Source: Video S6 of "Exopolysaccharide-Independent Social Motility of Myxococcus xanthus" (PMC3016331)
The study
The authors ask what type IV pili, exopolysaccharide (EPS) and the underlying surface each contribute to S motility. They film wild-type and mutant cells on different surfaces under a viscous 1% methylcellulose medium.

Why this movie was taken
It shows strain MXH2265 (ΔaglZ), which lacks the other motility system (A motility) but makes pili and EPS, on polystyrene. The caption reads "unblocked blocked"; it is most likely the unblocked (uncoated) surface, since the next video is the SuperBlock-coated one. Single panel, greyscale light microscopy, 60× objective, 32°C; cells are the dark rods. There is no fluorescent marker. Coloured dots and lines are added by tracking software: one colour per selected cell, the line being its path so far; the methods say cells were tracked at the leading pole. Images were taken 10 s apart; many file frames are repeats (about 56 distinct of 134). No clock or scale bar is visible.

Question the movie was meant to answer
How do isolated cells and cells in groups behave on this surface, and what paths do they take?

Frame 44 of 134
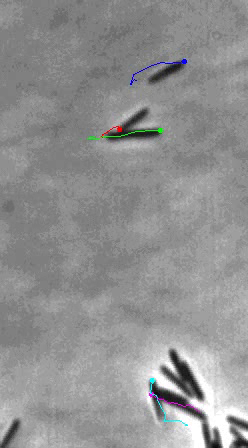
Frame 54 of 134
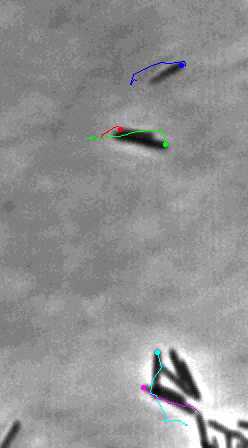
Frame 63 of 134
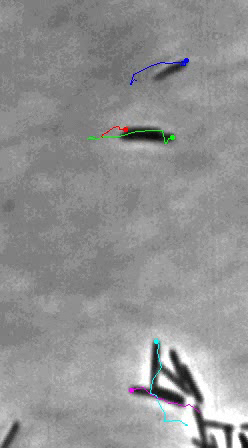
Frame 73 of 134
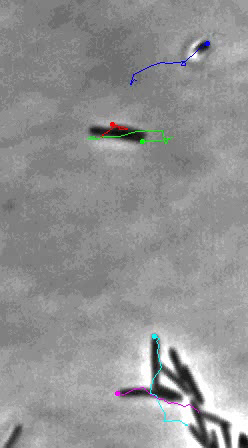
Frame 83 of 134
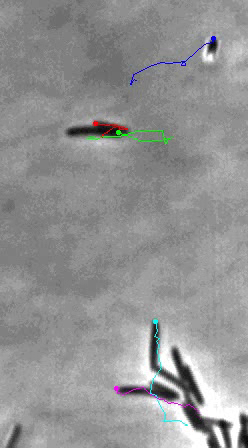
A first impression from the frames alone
A running cell lifts its rear before it lunges, then stands on its leading pole and stays there. Seen: well before the cell stands up, its trailing end becomes paler and blurred while its front stays dark (about frames 50-65). It then lunges most of a cell length (65-68), foreshortens with a bright fringe (73), and pivots about a nearly fixed marked pole until the end, at times as a bright ring. The loss of rear contact seems to come before the lunge, so standing may be the end of gradual rear detachment and not a sudden accident. Known: in this medium, M. xanthus cells can attach to polystyrene by pilus tips and stand without travelling. Inference: if rear adhesion (EPS or cell surface) fails while the front pilus grip holds and retracts, the cell could jump forward and then be held on end. That would be a switch from productive crawling to non-productive tethering. Rivals are focus drift or a slightly uneven surface under the rear.

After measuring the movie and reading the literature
Bacterium's rear lifts before it stands on end
In four of four clearly visible cases, a crawling Myxococcus cell's rear faded, as if lifting off the plastic, for 20 seconds or more before the cell stood on its front tip; standing is well known, and rear lifting often does not lead to it.

First, what could not be shown. At one exposure per 10 s, with no labelled pili, these movies cannot say whether a failing rear grip lets the cell jump or whether a pull at the front tips the cell. A test excluding the last exposures before standing was not run. And rear lift alone does not predict standing well.

Myxococcus xanthus pulls itself along with pili at its front pole; on plastic under methylcellulose many cells end up held by one pole, standing. The movie has about 29 real exposures. For seven exposures the upper cell's rear is 0.89-0.96 as dark as its front. It then runs, and as it runs the rear fades: 0.83, 0.37 (0.65 by another method), 0.61. It recovers to 0.86, fades to 0.58-0.73 for four exposures, then jumps about 3.3 um, 0.6 of its length, with the rear nearly gone. A bright fringe and swinging follow; the pole settles about 50 s after the jump, and the cell is a ring near the end. The neighbouring pair and the cluster stay sharp; cells leaving the lower-left corner do lose sharpness. So the fade is real, but it starts earlier than reported, follows the start of running and is not steady.

Rear fading preceded standing in 4 of 4 clean onsets: this cell, two ΔaglZ cells in S5 (about 20 s) and, by eye, one ΔdifA cell in S1 (about 60 s). One edge cell in S5 showed little fading but was unusable. A lunge was seen in 1 of 4. In S5 asymmetric exposures were followed by standing more often (7/153 against 10/1062), but 146 of 153 were not, 10 of the 17 pre-standing exposures were symmetric, and the exposures are not independent. S1 showed no usable difference (1/45, 1/92). The light-blue cell here fell to 0.54, recovered to 0.98 and kept travelling.

The best account is a crawling cell that tilts repeatedly and is eventually tethered upright. Tilt and standing are seen; pili, rear adhesion and cause are inferred.

The source paper defines tethering, counts it in another strain (Fig 2) and prints this cell pale-reared at 100 s and as a ring at 200 s (Fig 4A). The nearest paper opened, PMC4731782, already reports pilus-tip standing without travel, more standing without EPS, and the adhesion idea. Only the time course of rear fading before standing, in four cells, remains as new.

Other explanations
1. Focus drift: about 3%. The neighbouring pair and the cluster stayed sharp; only the departing lower-left cells lost sharpness.
2. Local slope or debris under the rear: about 7%. For: cannot be excluded. Against: fading travels with the cell and fluctuates while it is nearly still (t11-t14).
3. Track overlay, masking or compression as the whole cause: about 5%. For: t8 is distorted, as the two methods differ (0.37, 0.65). Against: the pale rear is visible off the line and in Fig 4A at 100 s.
4. Within tilt plus tethering, the main alternative to failed rear adhesion: the front pilus pulls partly downward and tips the cell, so lift is a consequence (about 40%). For: PMC4731782 infers mainly vertical pulling in tethered cells. Not separable at 10 s.
5. Lunge as a slingshot (sudden pilus release): about 10%. Described for P. aeruginosa (abstract only); one 10-s step cannot resolve it.

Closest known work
PMC4731782 (opened; Results, Discussion and much of Methods): nearest. M. xanthus on polystyrene in 1% methylcellulose, 10-s frames. Same: cells stand by pilus tips and do not travel; EPS- cells stand about 3 times more; EPS proposed to favour lying flat. Different: population fractions; no pre-standing rear lift in the parts I read. Left as new: only the time course of rear fading before standing, in 4 cells.
PMC3016331 (source, opened): defines and counts tethering and prints this cell.
PMC6581867 (search abstract only): Caulobacter Tad pili reorient cells upright within seconds.
PMC4263163 (search abstract only): P. aeruginosa slingshots.

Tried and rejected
Onset detection by length gave 3 candidates each in S1 and S5; viewing showed that two of the S1 ones and one S5 one were an already-standing, a merged and an edge cell. The stricter detector returned 4 S5 onsets (2 clean, 2 at the edge) and none in S1, so the S1 case rests on viewing. S1 rate test: 1 of 45 versus 1 of 92, uninformative. S2 (SuperBlock, EPS-): 0 of 32 and 0 of 577, no onsets to test. The segmentation-based ratio lost the axis at t13 and was replaced by the fixed-axis measure. Light-blue values before t20 were discarded because other cells touch it. Not run: the S5 test without the last two exposures before standing, and a per-cell version of it.

